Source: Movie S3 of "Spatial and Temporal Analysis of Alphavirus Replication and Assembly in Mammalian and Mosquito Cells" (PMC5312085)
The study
The authors put fluorescent tags on Sindbis virus proteins and use live imaging and electron microscopy to follow virus replication and assembly in mammalian (BHK) and mosquito (C6/36) cells.

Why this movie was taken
It is a mutant control for the movies of dually labelled virus. Live BHK cells were transfected with viral RNA carrying two tags: nsP3-eYFP (green, a replication protein) and mCherry-E2 (red, an envelope glycoprotein). The RNA also carries a mutation in the cytoplasmic tail of E2 (residues 400-402, YAL to AAA), the part that contacts the viral capsid protein. Grey is the transmitted-light (DIC) image. Single view, 60x oil objective, 37 °C. The printed clock runs from about 2 s to 3 min 17 s, about 2 s per frame over 97 frames. Time after transfection is not stated. Scale bar 10 µm.

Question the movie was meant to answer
Where are the red and green proteins in cells making this mutant, including at the cell surface and its thin extensions (filopodia), and do red particles leave the surface during filming?

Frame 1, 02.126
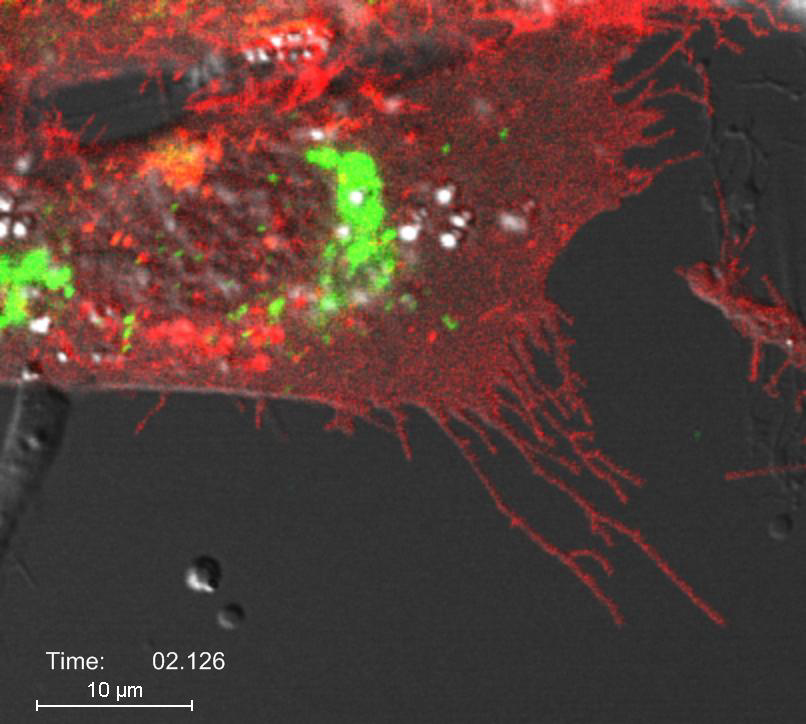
The BHK cell is making both halves of the Sindbis programme: nsP3, part of the machinery that copies viral RNA, and E2, the glycoprotein that should coat new virions. In other work on alphaviruses, replication complexes form in membrane spherules, and nsP3 also gathers into cytoplasmic assemblies with host proteins. E2 travels with E1 through the ER and Golgi to the plasma membrane, where its tail docks into a pocket on the capsid protein of nucleocapsids and drives budding. The YAL-to-AAA change disrupts that contact, so the movie tests whether E2 still reaches the surface and whether particles leave it.

Expression is already well advanced. nsP3 is concentrated in large clumps flanking the probable nucleus, with smaller puncta scattered through the cytoplasm. E2 fills patches beside the nucleus, probably secretory compartments, and one patch carries both proteins. E2 also covers the cell surface and runs along branched filopodia, some roughly 20 µm long, while nsP3 is not evident there. The mutant tail therefore has not blocked delivery to the surface. E2 looks fairly continuous along the filopodia, as expected for membrane-embedded glycoprotein, though single virions would be below the resolution limit. One frame cannot show whether any are released.

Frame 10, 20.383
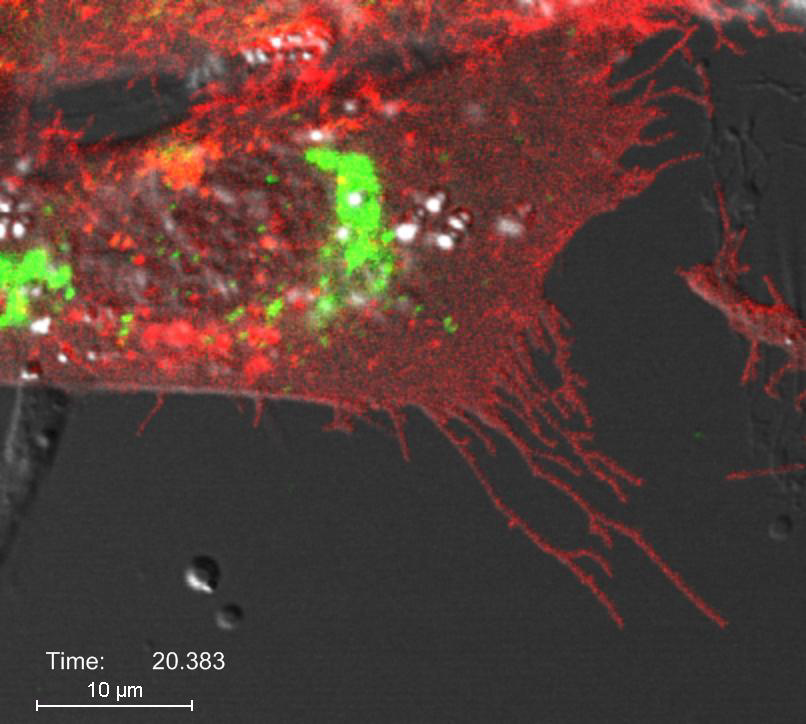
Two kinds of nsP3 assembly behave differently in this cell. The large clumps beside the nucleus keep their outlines over about 18 s, as expected if they are massive, cohesive or anchored to membranes or cytoskeleton. Some small puncta in the thinner cytoplasm, in contrast, shift, fade or disappear from where they were, probably by moving along or out of the thin optical section; a curved punctum nearer the filopodia and another at the smooth free edge stay put. Refractile granules next to the big clump, perhaps lipid droplets or vesicles, rearrange by up to about 1 µm, so the cytoplasm is mobile and the clumps' stillness is not simply that of a dead cell.

A compact E2 body lies beside the curved nsP3 punctum from the first frame. It jitters, once by about 1 µm in 2 s, but ends only about 0.5 µm from where it began, which suggests a vesicle or endosome on a loose tether rather than one in steady transport.

Mutant E2 stays spread over the surface and along the filopodia, whose tips and branches barely move. No E2-bearing particle is seen detaching or drifting into the medium. That fits a budding defect from the lost capsid contact, but the interval is short, and single virions could be too dim or fast to catch.

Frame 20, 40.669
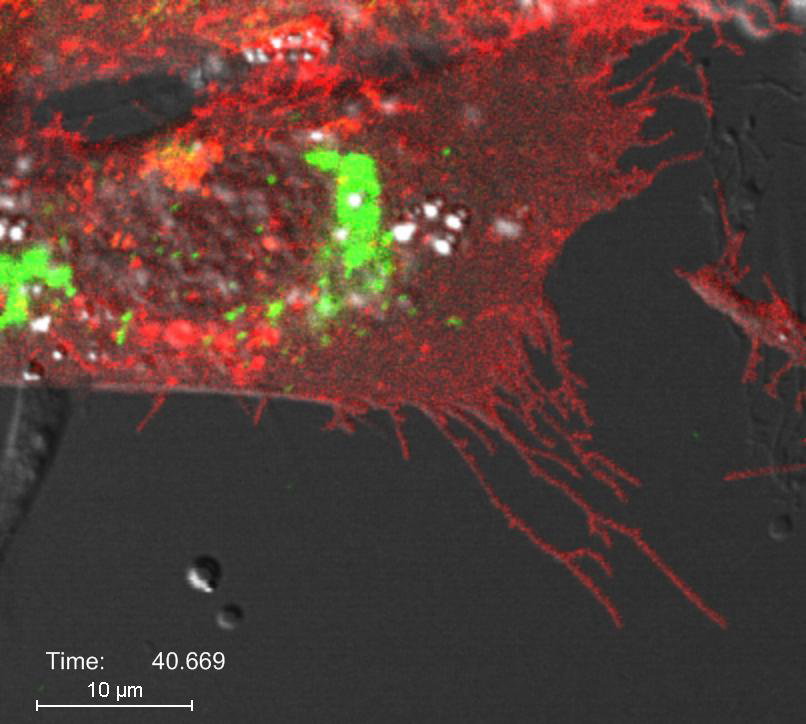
The cell keeps its replication and glycoprotein compartments largely in place over these 20 s, while smaller structures between them move. The big nsP3 clumps and the mixed nsP3/E2 patch beside the nucleus hold their outlines, so any exchange of protein within them leaves no visible trace. The curved nsP3 punctum nearer the filopodia stays in place but looks flatter, probably by turning or shifting in depth.

The compact E2 body that lay beside that punctum is still in the thin cytoplasm. It drifts slowly, about 0.8 µm back toward the nucleus over 18 s, and dims slightly at the end. The nsP3 punctum does not follow, so the two are probably separate bodies that happened to lie close. The E2 body may be a transport vesicle or an endosome; nothing shows it fusing with the surface.

Mutant E2 still lines the same filopodia, whose branches and tips hardly move. With no E2 particle seen separating, the second quiet interval strengthens the case that surface delivery is not leading to obvious release, although single dim virions could still be missed.

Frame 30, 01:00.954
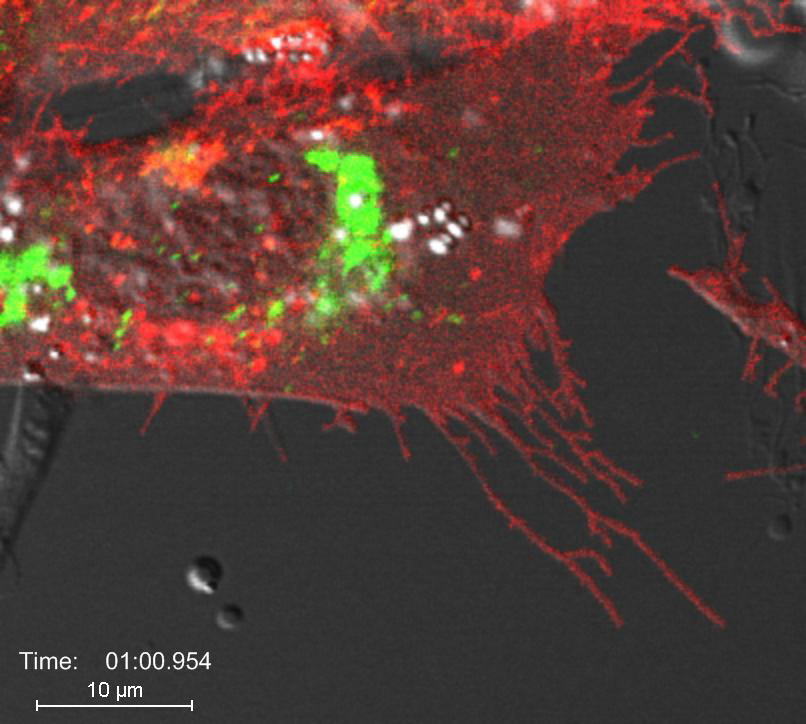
The cell moves E2 through its thin cytoplasm in a discrete carrier. The E2 body that had lingered beside the curved nsP3 punctum sets off just after 0:41, probably the same body: it shifts about 1.6 µm sideways within one frame interval, then runs about 1.9 µm toward the filopodial bases by 0:51 and stays put for the last 10 s. A wait, a run of up to about 0.8 µm/s and a stop suggest a vesicle or endosome on the cytoskeleton, with the stop perhaps reflecting tethering. It remains compact, so fusion with the surface is not shown, and its direction alone cannot separate secretory from recycling traffic.

The large nsP3 clumps remain fixed. The curved nsP3 punctum alternates between hooked and flat profiles without travelling, so its earlier flattening was a reversible wobble or turn.

The long E2-lined filopodia hardly move, while a process about 4 µm long gains its first E2 signal on the smooth free edge. Transmitted light had already traced it faintly for tens of seconds, so it has more likely swung into the thin fluorescence section than newly grown. Still no E2 particle is seen leaving the surface.

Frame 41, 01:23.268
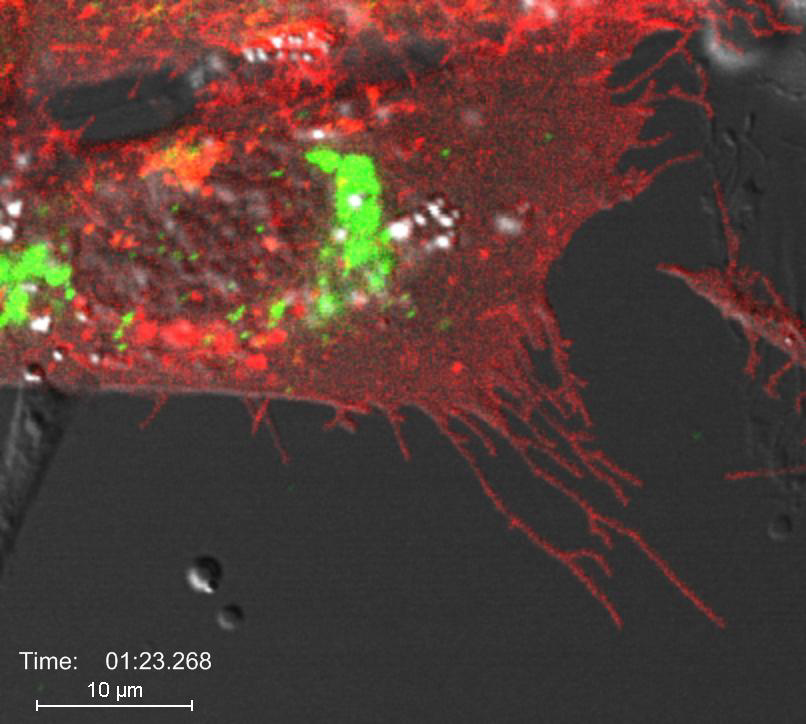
The cell keeps moving small bodies through its thin cytoplasm while the large nsP3 clumps stay fixed. An nsP3 punctum flickers in and out of view well out in the flat outer cytoplasm, while another, closer to the big clump, holds its place. Small nsP3 assemblies are therefore not confined to the perinuclear zone, and the outermost probably bob through the thin optical section. The long-lived curved punctum, by contrast, has given way to a fainter spot slightly nearer the nucleus, probably by drifting and leaving focus.

The E2 carrier that stopped earlier is still parked, perhaps tethered. E2 bodies beside the nucleus and above the big clump rearrange, consistent with continuing membrane traffic.

The long filopodia hold their shape. The faint process on the free edge is now clearer in E2 without growing noticeably, while its neighbour dims and looks shorter; tilting through focus may explain both. One separate E2-coated process advances its tip by about 0.7 µm, mostly in the final seconds. This is membrane protrusion, not particle release; no E2 particle is seen leaving.

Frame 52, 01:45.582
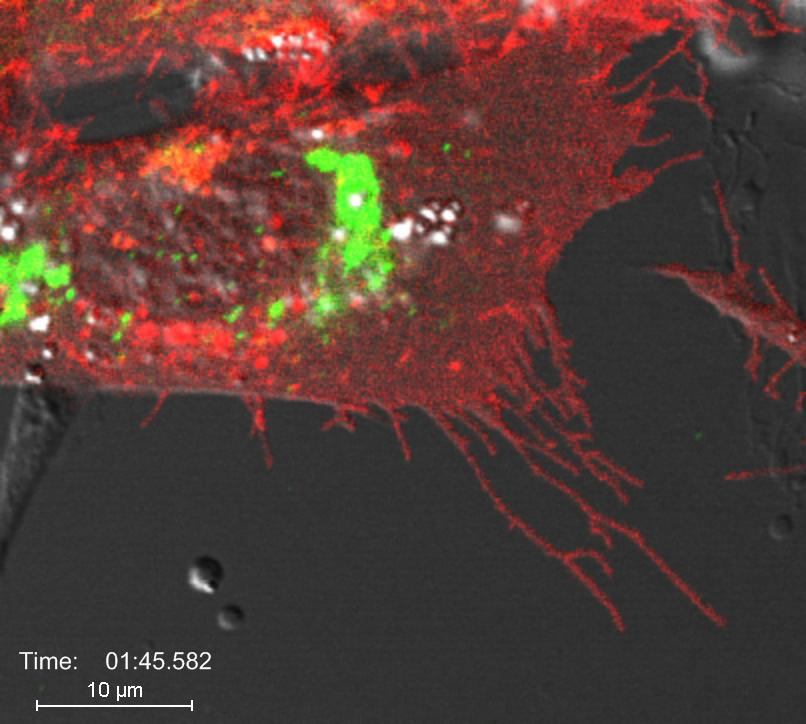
The cells keep remodelling their E2-coated protrusions, but without visible release. The narrow process of the neighbouring cell, whose tip had begun to advance, lengthens by about 2 µm by 1:41, at roughly 0.1 µm/s. That speed is compatible with actin-driven protrusion, though bending into the focal plane could contribute; its tip is fainter by the end. On the free edge of the main cell, the longer of two adjacent processes holds still until about 1:37, then its tip swings about 1 µm toward the other and the two overlap. This supports tilting, rather than growth or shrinkage, for the earlier changes there. E2 moves with these membranes, as expected for a glycoprotein held in the surface.

Inside, an E2 body reaches the nsP3 punctum that has sat at the smooth free edge since the start, arriving at about 1:43 and stopping against it. The outer nsP3 punctum is lost from view, while the large clumps and several small puncta over the nuclear region stay put. Small nsP3 assemblies therefore differ in mobility. The E2 carrier remains parked, and the refractile granules reshuffle beside the clump.

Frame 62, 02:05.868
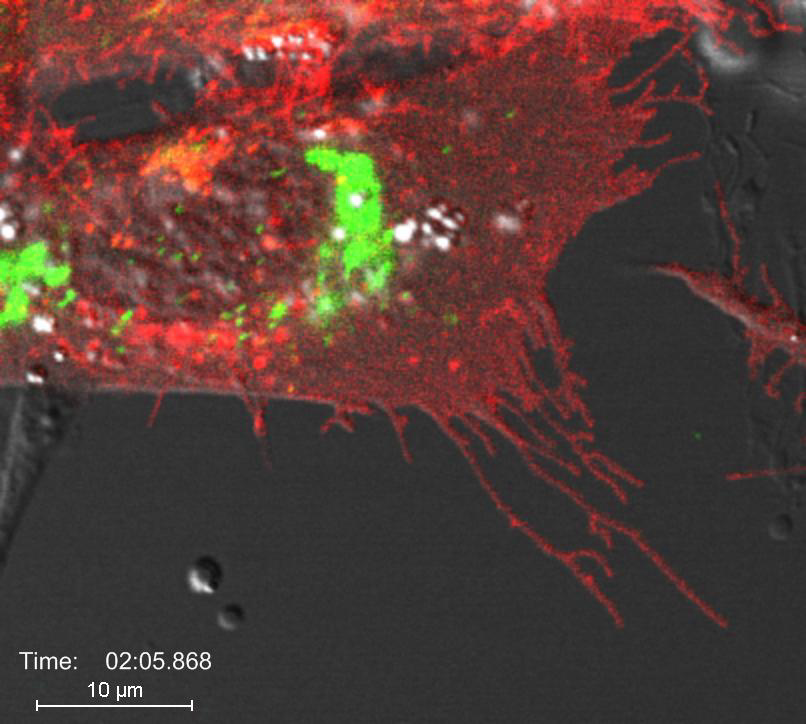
The cell holds an E2 body against the small nsP3 punctum at its free edge. The nsP3 punctum has been there since filming began. The E2 body, newly arrived, starts up to about 0.5 µm to one side, then slides until the two overlap completely by 2:06. In other alphavirus work, vacuoles derived from endosomes and lysosomes carry replication spherules (PMC8399458), so membrane contact or a shared vacuole is possible. But the two came together from different places and were resolved as neighbours at first, so a docking or chance encounter of separate bodies is likelier. nsP3 puncta also show in the outer cytoplasm in the last frame, while the large clumps and the parked E2 carrier hold.

Thin E2-coated processes keep moving. One pokes into the gap between the two cells by about 1:52 and remains. The neighbour's advancing process loses E2 signal from its last 1–2 µm, yet transmitted light still traces a faint tip, which favours tilting out of the thin fluorescence section over retraction. The long filopodia barely change, and again no E2 particle is seen leaving.

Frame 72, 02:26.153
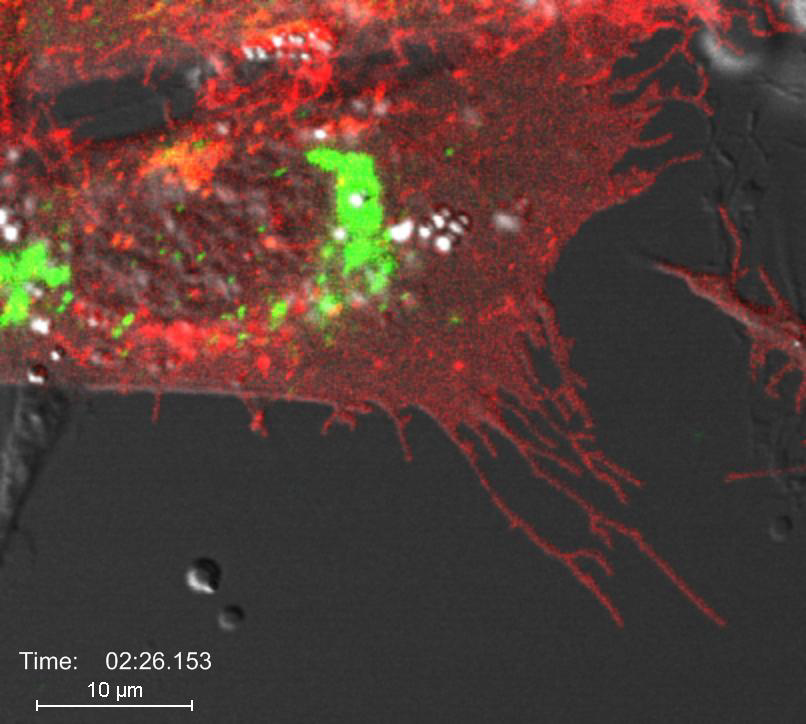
The cell now separates the nsP3 and E2 bodies that had met at its free edge. The E2 body pulls away from about 2:10 and lies about 1 µm off by 2:14, while the nsP3 punctum stays where it was and only fades later. Their overlap was therefore a passing contact between two bodies, not one vacuole carrying both proteins. The study's authors likewise describe nsP3 vesicles as largely segregated from E2 vesicles in BHK cells with the unmutated virus. Elsewhere, outermost nsP3 puncta come and go, while one nearer the big clump and the parked E2 carrier hardly move. E2 bodies come and go beside the unmoving large nsP3 clump, and the refractile granules regroup late in the interval.

Short E2-coated processes now mostly lose labelled length. One on the free edge loses the E2 of its thin end, about 2 µm, but transmitted light still shows that end for a few seconds afterwards, which favours tilting out of focus. One on the neighbouring cell loses about 1.3 µm abruptly between 2:16 and 2:20, by retraction or tilt. The long filopodia hold their E2 and their shape, and no E2 particle is seen pinching off as the short tips recede.

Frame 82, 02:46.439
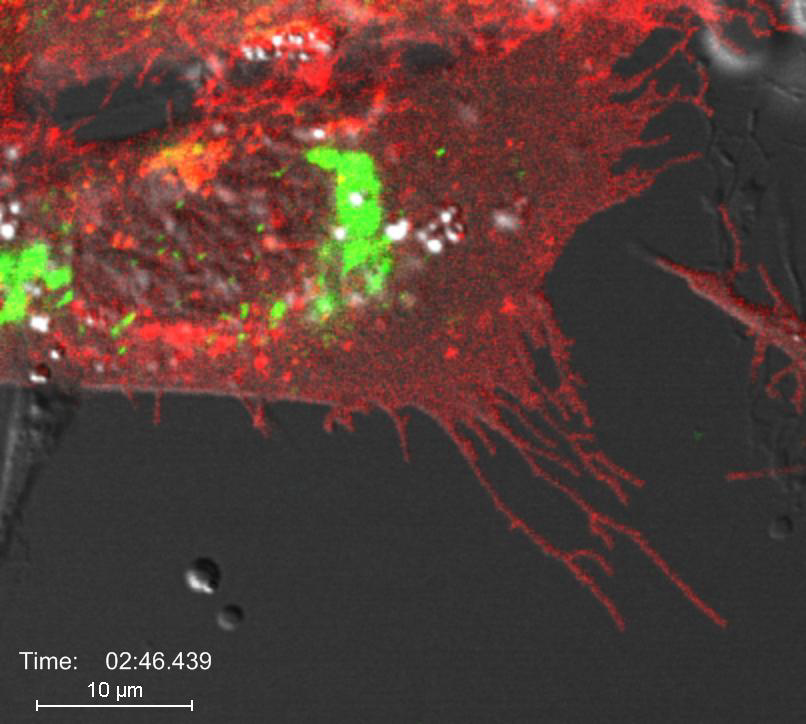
The cell is pulling cargo back inward, one body at a time. The long-parked E2 carrier leaves its resting place and moves about 1 µm back from the filopodial bases, mostly between about 2:28 and 2:34, then slows. The long-stationary nsP3 punctum in the outer cytoplasm also shifts, by roughly 0.5 µm toward the large clump, but mainly at about 2:40. This difference in timing argues against one shared cytoplasmic flow and favours separate tethering and release, perhaps with intermittent motor pulling. The carrier stays compact after a long wait near the surface, so these frames fit a recycling or endocytic body at least as well as secretory delivery.

A lower nsP3 punctum is lost by about 2:36 while another enters farther out, so small assemblies keep passing through the section beside the fixed clumps. The long filopodia keep their E2, shape and tips, and the neighbour's process barely changes. Again no E2 particle is seen leaving.

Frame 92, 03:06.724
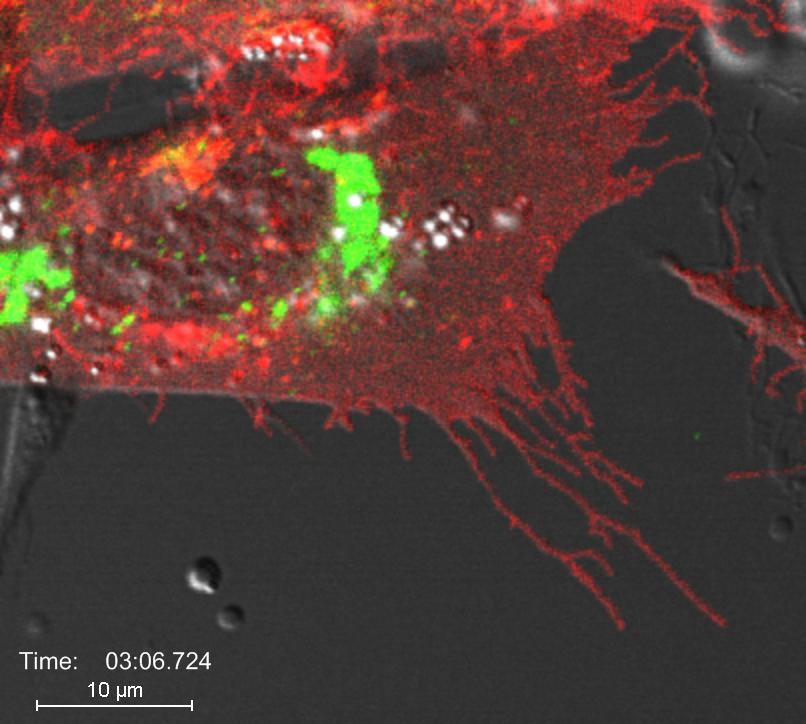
The cell sends its E2 carrier through a sharp reversal. The carrier first continues inward by about 0.7 µm to 2:52, then, if it is the same body, dashes about 1.9 µm obliquely outward by 2:56, at roughly 0.5 µm/s, and pauses. Such stop-and-go reversal suits intermittent motor-driven transport and shows that the inward run was not a commitment to return. The nsP3 punctum that had begun to shift keeps edging about 1 µm toward the large clump and dims, while the clump itself stays put.

The short E2-coated processes keep remodelling while the long filopodia hold shape. On the free edge, a process about 4 µm long gains E2 signal by about 2:54 and persists, where an earlier one lost its thin end. Transmitted light shows its shaft several seconds before E2 does, so it has swung into the section rather than grown. A nearby process tilts sideways, and the neighbour's narrow process loses about 0.9 µm of E2-labelled tip, almost all of it at about 3:04, while a faint transmitted-light trace persists beyond. Still no E2 particle is seen leaving, even where membranes move.

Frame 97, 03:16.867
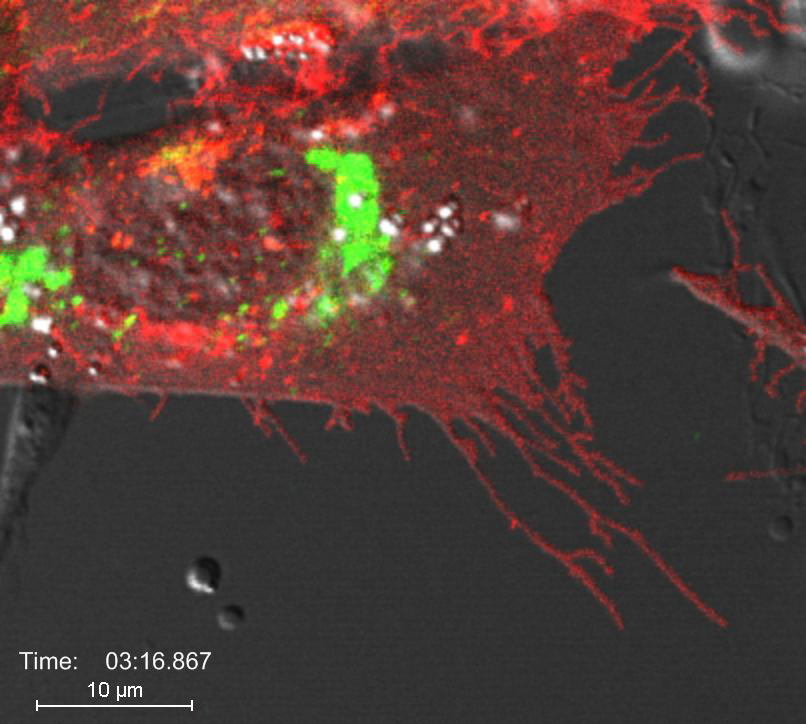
The cell ends the movie much as it began, with mutant E2 delivered to the surface and held there. Its long filopodia stay E2-lined and almost still, while nsP3 remains in fixed perinuclear clumps and scattered cytoplasmic puncta, with none evident along the filopodia. The E2 carrier stays paused after its earlier run, so it is probably tethered again. Above the large clump, E2 bodies and a refractile granule rearrange, as does the granule group beside it, so membrane traffic continues.

On the free edge, the faint 4 µm process carries clearer E2 signal along nearly its full length without growing much, further supporting a swing into focus. The neighbour's narrow process keeps its shortened E2-labelled length and only swings slightly.

No E2 particle is seen leaving in over three minutes. Together with intact surface delivery, this fits a block at budding, where E2's tail should grip capsid. In earlier work, mCherry-E2 virus with this same tail change was non-budding and shed no fluorescent particles from transfected BHK cells (PMC4690852). Neither capsid nor single dim virions can be assessed here, so this movie alone supports that block rather than proving it.

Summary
BHK cells run two halves of the Sindbis programme in different places. nsP3, part of the RNA-copying machinery, gathers in large clumps flanking the probable nucleus and in small cytoplasmic puncta. Mutant E2 fills perinuclear patches, probably secretory compartments, and coats the surface and filopodia. This layout was established by 0:02 and persisted to 3:17. The large clumps stayed fixed, while small puncta shifted, appeared and disappeared, partly by changing focus. One compact E2 body hovered in the thin cytoplasm from 0:02, ran to the filopodial bases (0:41–0:51), parked, moved about 1 µm inward from 2:28, then probably dashed about 1.9 µm outward by 2:56, consistent with intermittent transport and tethering. Another E2 body joined a stationary nsP3 punctum at the free edge (1:43) and left it again (2:10–2:14). The longest filopodia barely moved. Short processes were livelier: the neighbour's lengthened by about 2 µm by 1:41 and later lost E2-labelled length, and those on the free edge came and went, mostly by tilting through focus. The cells thus stayed active, but no E2 particle visibly left.

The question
Largely answered for location, partly for release. From 0:02 to 3:17, mutant E2 covers the plasma membrane and lines filopodia to their tips, while nsP3 stays in the cell body, with none detectable along the filopodia. Surface delivery therefore survives the YAL-to-AAA change. No E2 particle was seen leaving in any interval, and no free E2 spot appeared in the open medium, although discrete E2 spots do show in the study's movie of a budding-competent E1 mutant. The long filopodia keep their shape and E2 coat throughout. This fits failed budding through lost capsid contact, and earlier work found the same tail change in mCherry-E2 virus enough to stop fluorescent particle release from BHK cells (PMC4690852). This movie alone does not prove it: capsid is unlabelled, single virions may be too dim or fast, and only about three minutes were filmed.

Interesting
First, two refractile granules within the big nsP3 clump hold position from 0:02 to 3:17, while those beside it reshuffle. The clump may be gel-like or membrane-bound and confine them. I am confident of the contrast in motion, not its cause. Similar large clumps appear in the E1-mutant movie, so the E2 tail change is probably not needed to make them. Photobleaching nsP3, a lipid dye and correlative electron microscopy would test this.

Second, nsP3 and E2 can overlap without sharing a compartment. At the free edge an E2 body came to a fixed nsP3 punctum, overlapped it for about 20 s and left, so that overlap was contact, not a shared vacuole. The perinuclear patch carries both throughout and could be either. I am confident of the separation at the edge and uncertain about the patch. Late-endosome and Golgi markers, double-stranded RNA staining and correlative electron microscopy would distinguish these.

Third, this cell has branched, E2-lined extensions roughly 20 µm long that barely move and end free of other cells. In Vero cells, long stable extensions touching neighbours needed the E2–capsid contact and were few in a budding-defective E2 mutant (PMC5158078). Those seen here may therefore be ordinary filopodia or retraction fibres held by adhesion to the glass. I am confident of their stillness and unsure of their identity. Actin, tubulin and adhesion markers, focal stacks, and uninfected and wild-type-infected cells would test this.

